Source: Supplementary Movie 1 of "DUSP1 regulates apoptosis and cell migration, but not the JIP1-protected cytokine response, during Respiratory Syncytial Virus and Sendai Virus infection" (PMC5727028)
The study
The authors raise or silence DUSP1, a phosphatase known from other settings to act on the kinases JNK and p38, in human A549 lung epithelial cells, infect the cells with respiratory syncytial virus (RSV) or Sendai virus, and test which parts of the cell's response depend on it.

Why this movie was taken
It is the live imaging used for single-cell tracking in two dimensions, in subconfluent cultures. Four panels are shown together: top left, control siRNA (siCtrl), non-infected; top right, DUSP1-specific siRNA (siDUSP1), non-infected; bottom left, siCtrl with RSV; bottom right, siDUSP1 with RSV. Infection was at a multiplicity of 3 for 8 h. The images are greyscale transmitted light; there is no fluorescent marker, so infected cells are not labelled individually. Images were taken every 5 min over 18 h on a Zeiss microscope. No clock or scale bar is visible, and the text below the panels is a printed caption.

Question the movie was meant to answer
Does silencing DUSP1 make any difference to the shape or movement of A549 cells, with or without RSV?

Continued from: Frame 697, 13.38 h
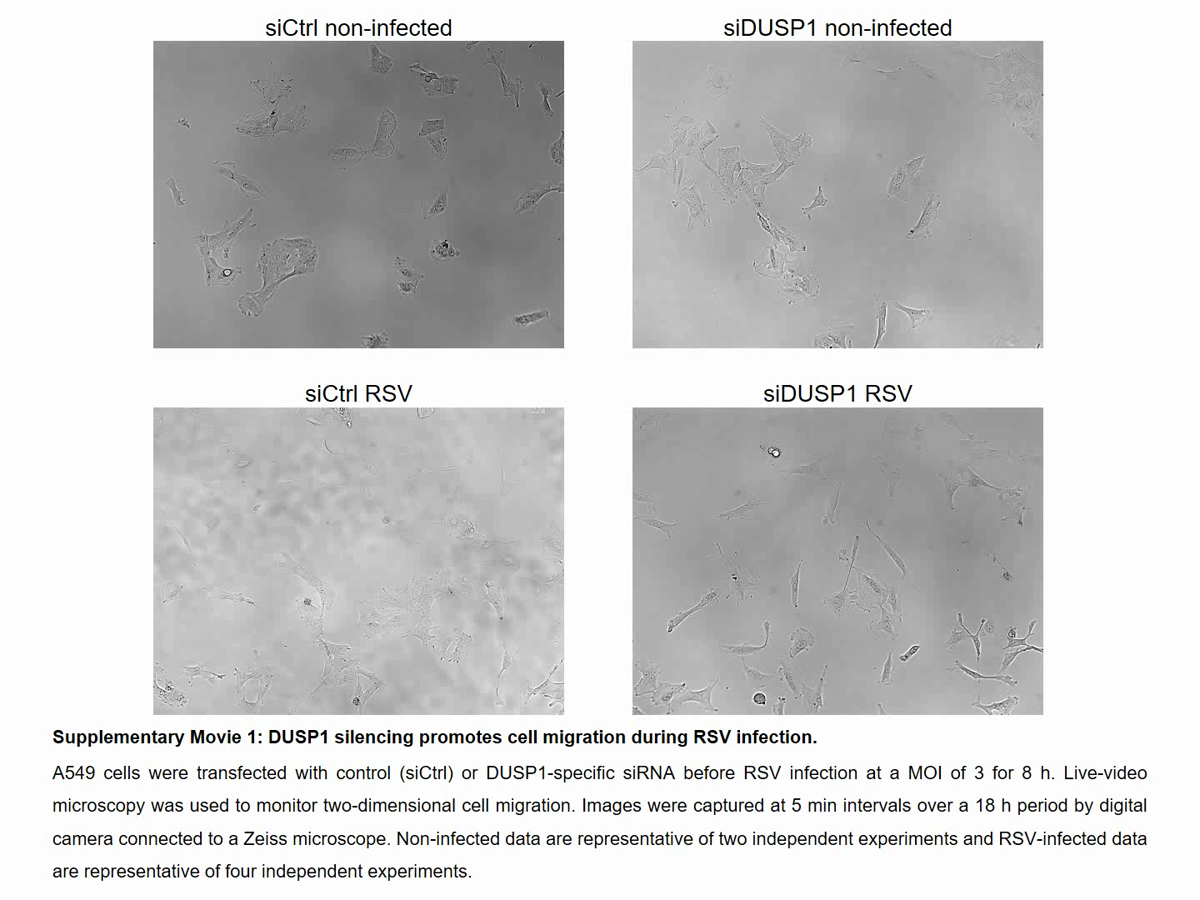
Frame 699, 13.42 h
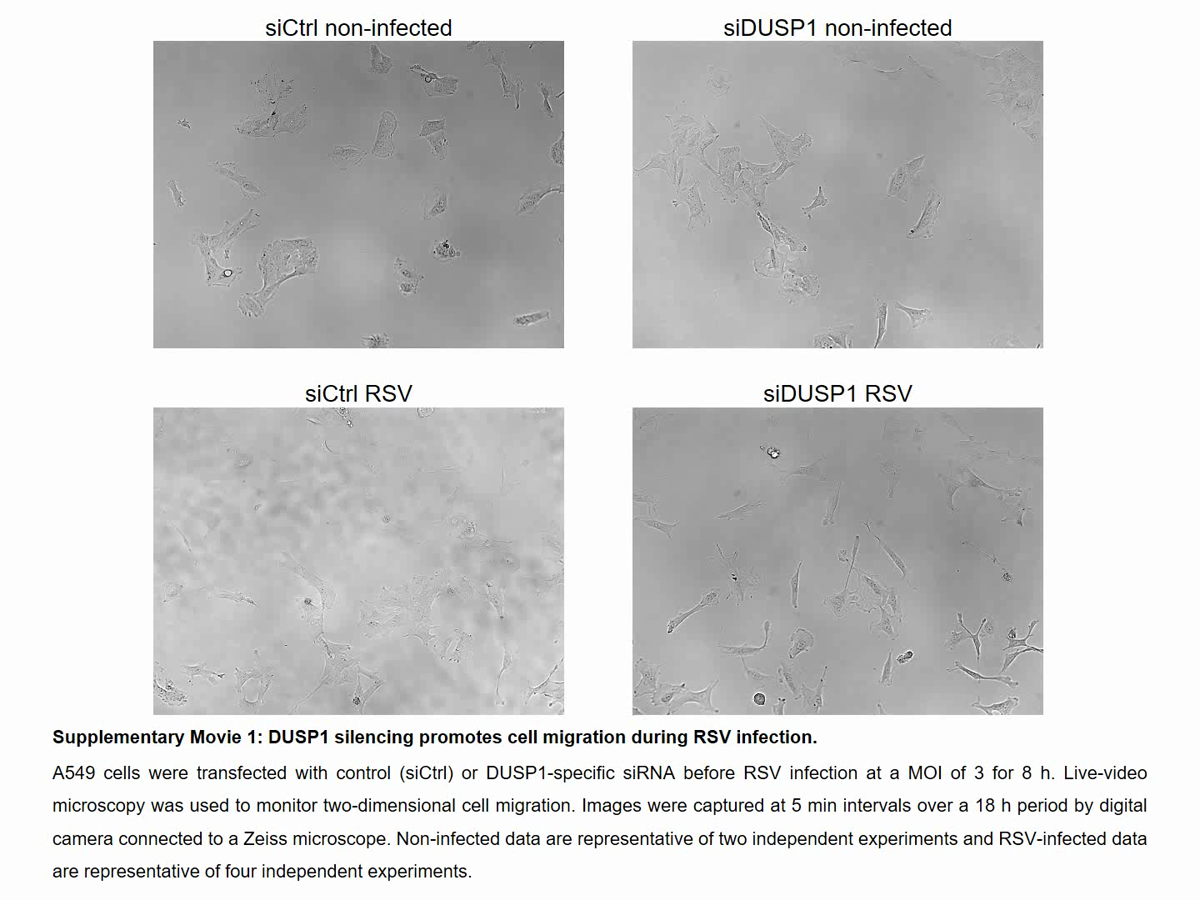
The most active cell over these two to three minutes is the siDUSP1 RSV cell that had crawled away from the crowded group. It shortens from a slim, tilted body into a more compact, darker one with almost no net advance. Myosin contraction after an end lets go would do this, and such shortening can be part of a crawling cycle, but early rounding or detachment would look similar. Elongation again would favour crawling.

Near the upper edge of that culture, the new pair loses its two clean bright outlines and looks more irregular. The daughters may be starting to flatten or overlap, although a small focus change could contribute. The dark round cell near the bottom stays undivided, and the isolated spindles hold their places.

In siCtrl non-infected, the round, bright-edged profile near the top is one of the two recent daughters, still unspread beside its flattening sister. Elsewhere the cells mostly keep their shapes, so this interval adds nothing on DUSP1 and migration.

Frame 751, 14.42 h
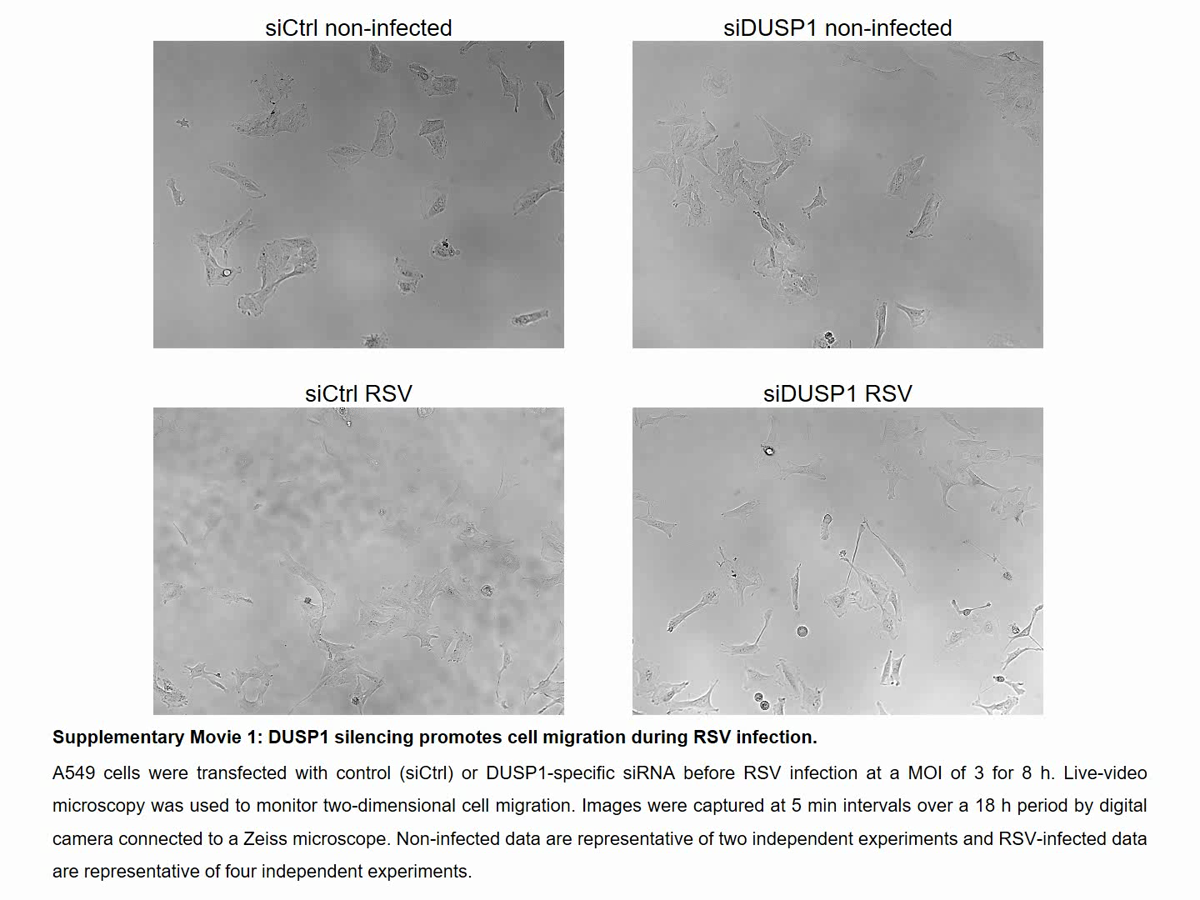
The cells are rounding and dividing in several cultures, most visibly in siDUSP1 RSV. There the dark round cell near the bottom stays single for about 50 minutes and then becomes two small round cells, so mitosis was the right reading. A cell at the bottom edge of siDUSP1 non-infected rounds and splits over a similar time. A nearby angular siDUSP1 RSV cell also rounds, perhaps entering mitosis.

The siDUSP1 RSV cell that had crawled and shortened elongates again beside a spindle, favouring a crawling cycle. In the last ten minutes, the branched cell pulls in its long lower arm, another in the lower-right group shortens, and a spindle above the centre gathers into a round body with a tail. Actomyosin contraction after adhesion release could explain all three, but contraction alone is not migration. The upper pair has not flattened as I suggested; it remains small and bright, so poor attachment or death is now plausible.

A round profile also appears in siCtrl RSV, so rounding is not particular to silencing.

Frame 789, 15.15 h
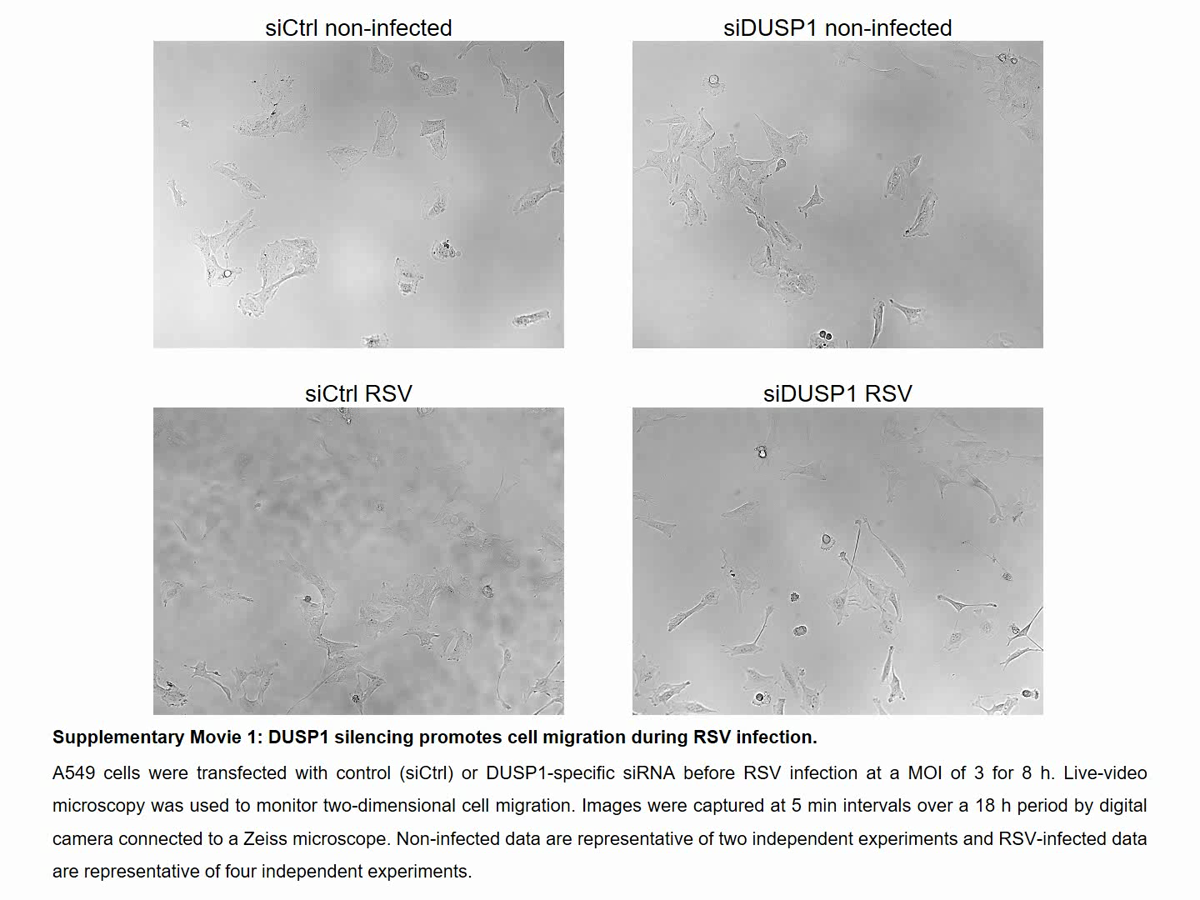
The siDUSP1 cells keep rounding and dividing over these 44 minutes, with or without RSV, and some with RSV also travel. Without infection, a cell near the upper right contracts, and by about 15.0 h has split into a close pair, fitting mitosis. A flat cell near the upper left becomes a bright sphere late in the interval, and an elongated cell at the edge of the cluster gathers into a round body, both probably as cortical tension rises and adhesions release for mitosis.

In siDUSP1 RSV, the tailed cell above the centre draws in its tail and becomes rounder, and an upright spindle nearby collapses late into a small dark sphere. Mitotic entry or detachment could explain either. The earlier angular cell stays round for most of the interval and ends oval, perhaps starting to divide.

Two cells move there. The crawler slides down past the spindle it had met, by nearly a body length, and the shortened cell near the lower right leaves its thin tether behind and moves about as far toward the edge. The branched cell above them stretches into a long two-ended form. Most siCtrl cells hold their places in both conditions, so this contrast does favour greater movement after silencing, in one field.

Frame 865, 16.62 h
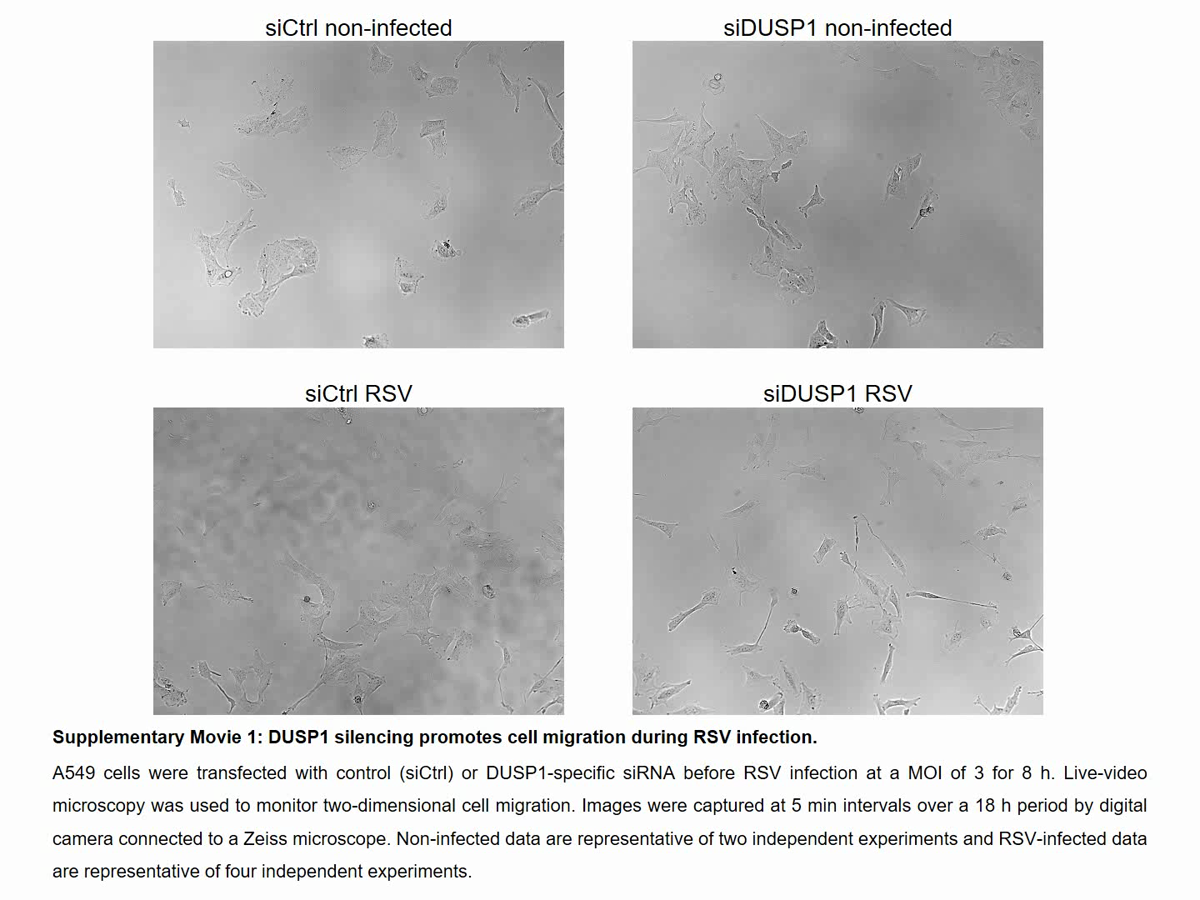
The siDUSP1 cells complete divisions with or without RSV, while several siDUSP1 RSV cells travel. Near the upper right of that culture, a cell draws in its long process, becomes an upright spindle by about 15.5 h, then shortens and spreads sideways about one body length lower. Near the lower right, the branched cell shifts its body about a length toward the central group, trailing a long process; the shortened cell leaves the field by about 15.9 h; and the earlier crawler reaches the bottom edge and spreads. Release behind and renewed adhesion ahead would produce these moves, and the field has not shifted to match.

The oval siDUSP1 RSV cell becomes a close, elongating pair, while the tailed round cell flattens without clear daughters, so its rounding was reversible. The collapsed spindle shrinks instead, favouring dying. The small bright upper pair flattens into pale cells, so its adhesion was only slow to return.

Without infection, three siDUSP1 cells become pairs: the upper left sphere and a cluster cell by about 15.8 h, and a spindle that rounds by 15.9 h by about 16.5 h. The bottom-edge daughters respread. Most siCtrl cells hold their places. That contrast fits greater motility after silencing during infection, though tracks must separate it from division.

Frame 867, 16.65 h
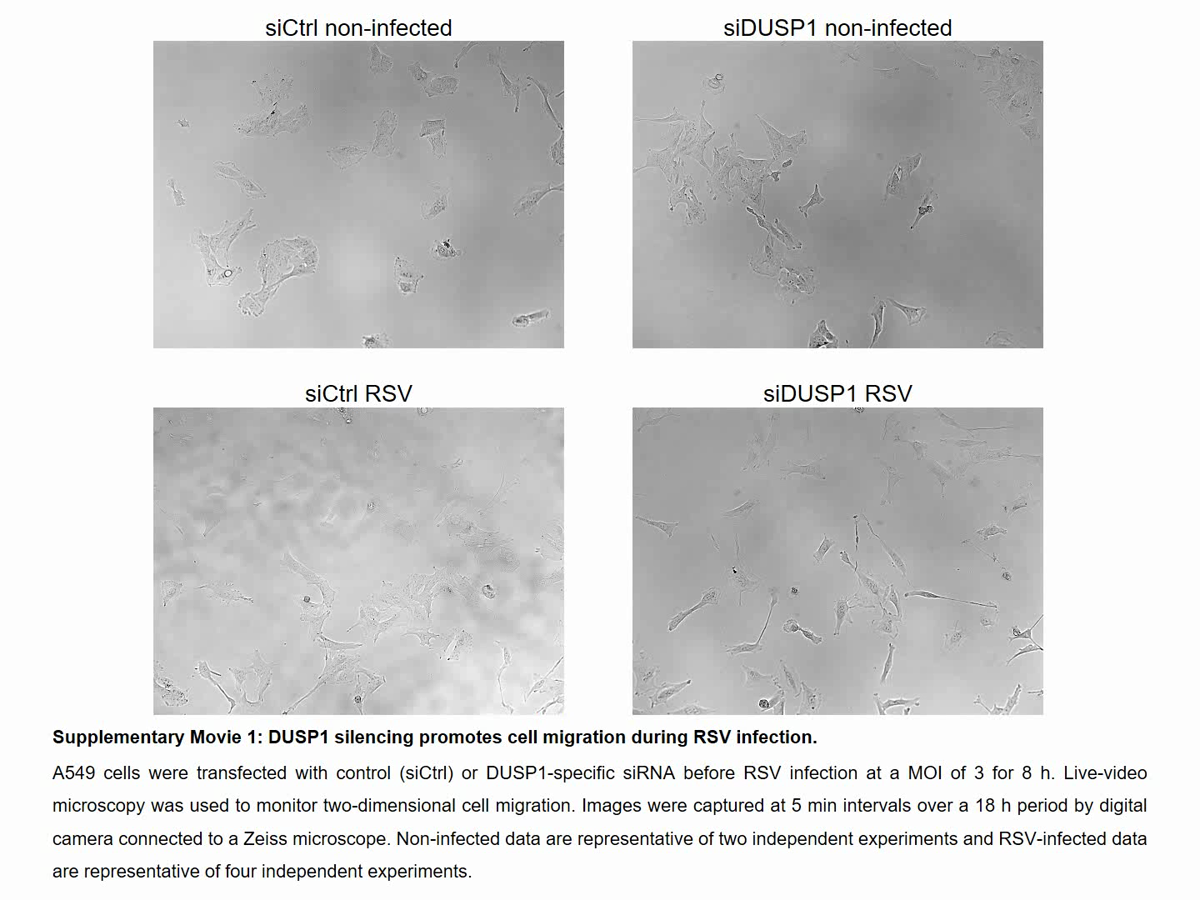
The cells keep their positions and most of their contacts in all four conditions over about two minutes, less than one 5 min sampling step, so this interval cannot show a difference in crawling speed. The strong change in siCtrl RSV is illumination. Beneath it, the spread cells, long processes and dark round profile beside the curved cell remain in place, so infection is not causing sudden detachment here. A link between the central spread group and the angular cell below it looks fainter. That could be a contact beginning to part, but the brightening alone could hide so thin a lamella.

In siDUSP1 non-infected, the recent doublet looks slightly less distinct as two bodies, perhaps early flattening or overlap of the daughters. In siDUSP1 RSV, the close pair and the long spindles hold their shapes, while a dark cell near the bottom looks a little more compact, too briefly to call mitosis. The case for greater motility after silencing is unchanged.

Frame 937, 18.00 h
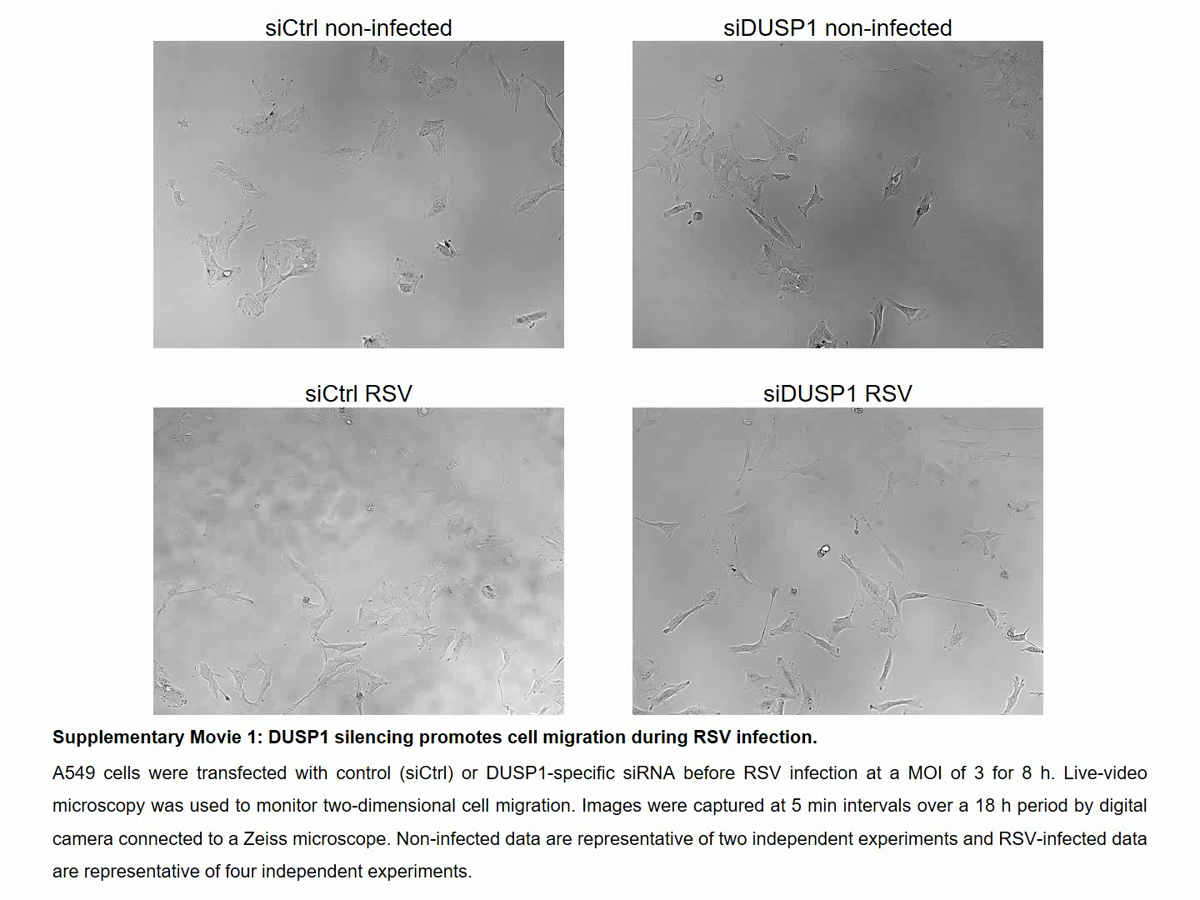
The siDUSP1 RSV cells are still dividing, respreading and shifting in the last 80 minutes. The compact cell above the central group becomes a sphere by about 17.1 h, holds that shape for some 40 minutes, and ends as a tight doublet, as mitosis and cytokinesis would produce. Below the group, the earlier close pair separates into two spread or elongated cells, now about a body length apart, so both probably rebuilt their adhesions. The beaded upright process nearby shortens late into small remnants, probably as its anchors release.

Without infection, a flat siDUSP1 patch at the cluster's edge contracts between about 17.3 and 17.6 h into two compact cells. One then rounds, perhaps for mitosis, though detachment is possible.

In siCtrl RSV, a cell near the left edge stretches along the substrate, but most siCtrl cells stay in place with or without virus. By eye, siDUSP1 RSV is the liveliest culture, which fits greater migration, but division and post-mitotic spreading contribute; only tracks across replicates can separate them.

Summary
A549 cells crawl by pushing out actin lamellae, gripping the substrate and pulling in the rear with myosin. JNK and p38, which DUSP1 is known to restrain, can tune these steps in other cells, but neither was measured here. Through about 8 h, cells mostly reshaped in place, and cells in both non-infected cultures divided repeatedly from the first minutes (siDUSP1 at 0.1–0.4 and 4.8 h, siCtrl at 0.4, 2.5 and about 3.6 h). From about 8.4 h, siDUSP1 RSV cells dropped contacts, drew in processes and began to travel. One left its neighbour, turned back near 11 h and crawled several compact-cell lengths to the bottom edge by about 16 h; another moved down into open substrate from about 9 to 15 h; three more shifted by about a body length or left the field between 14.4 and 16.6 h. Later divisions occurred in every culture: siCtrl at 10.8 and 12.7 h, non-infected siDUSP1 at 11.3 h and 14.4–16.5 h, siCtrl RSV at 11.8 h, and siDUSP1 RSV from 12.4 h. I saw no obvious syncytia or mass detachment.

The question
Partly. With RSV, silenced cells look more mobile: about five cells travel between 8.4 and 16.6 h. The ground covered by cells also changes most there. Between 6 and 18 h, the areas they occupy overlap by about 0.37 (1 would mean no change), against about 0.6 in siCtrl RSV, 0.75 in non-infected siDUSP1 and 0.87 in non-infected siCtrl. This is turnover of place, not speed: division and respreading contribute, and mottled background lowers the siCtrl RSV value. Some siDUSP1 RSV spindles barely move in 18 h. Without infection, silencing gives no clear migration gain by eye. RSV alone is reported to raise motility of A549 cells (PMC5142808), so the virus may supply part of the effect. For shape, slender siDUSP1 RSV cells were already common at 0 h and spindles occur in every condition, so a consistent effect is unproven. One field per condition, uneven density and field shifts limit the comparison; the caption's claim rests on tracks and replicates, not this view.

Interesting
After 14 h I count about five divisions in non-infected siDUSP1 and three in siDUSP1 RSV, and none in either siCtrl field. Yet before 14 h the two non-infected cultures divide about equally. DUSP1 loss might alter cell-cycle timing, or the fields may simply differ in cell number and phase. RSV is reported to arrest the cycle of lung epithelial cells (PMC3360651), which could keep divisions few in siCtrl RSV. Confidence is low. Count mitoses per cell across fields, using a cell-cycle reporter and JNK or p38 inhibitors.

Several new daughters reattach unequally: a sister stays round for hours while the other spreads, in siCtrl and siDUSP1. One non-infected siDUSP1 pair closes back into a single outline at about 1.5 h, perhaps a failed cleavage. Label nuclei and membranes to test this.

Long, thin, sometimes beaded processes appear in both RSV cultures. The siCtrl RSV one withdraws slowly over the 18 h, as a slow-releasing tail would; others extend between siDUSP1 RSV cells at 18 h. RSV-induced filopodia are reported to carry virus to neighbours (PMC5142808), but these processes are much larger and may not be the same. Label actin, microtubules and RSV, and compare at matched density.

Dark spheres stay on or beside spread siCtrl RSV cells from about 1–3 h to 18 h, far too long for mitosis; one descends from a body that was blebbing at the start. They could be dead cells stuck to, or engulfed by, neighbours. Confidence is moderate that they are not dividing, low for engulfment. Test with membrane and caspase dyes and confocal sections.

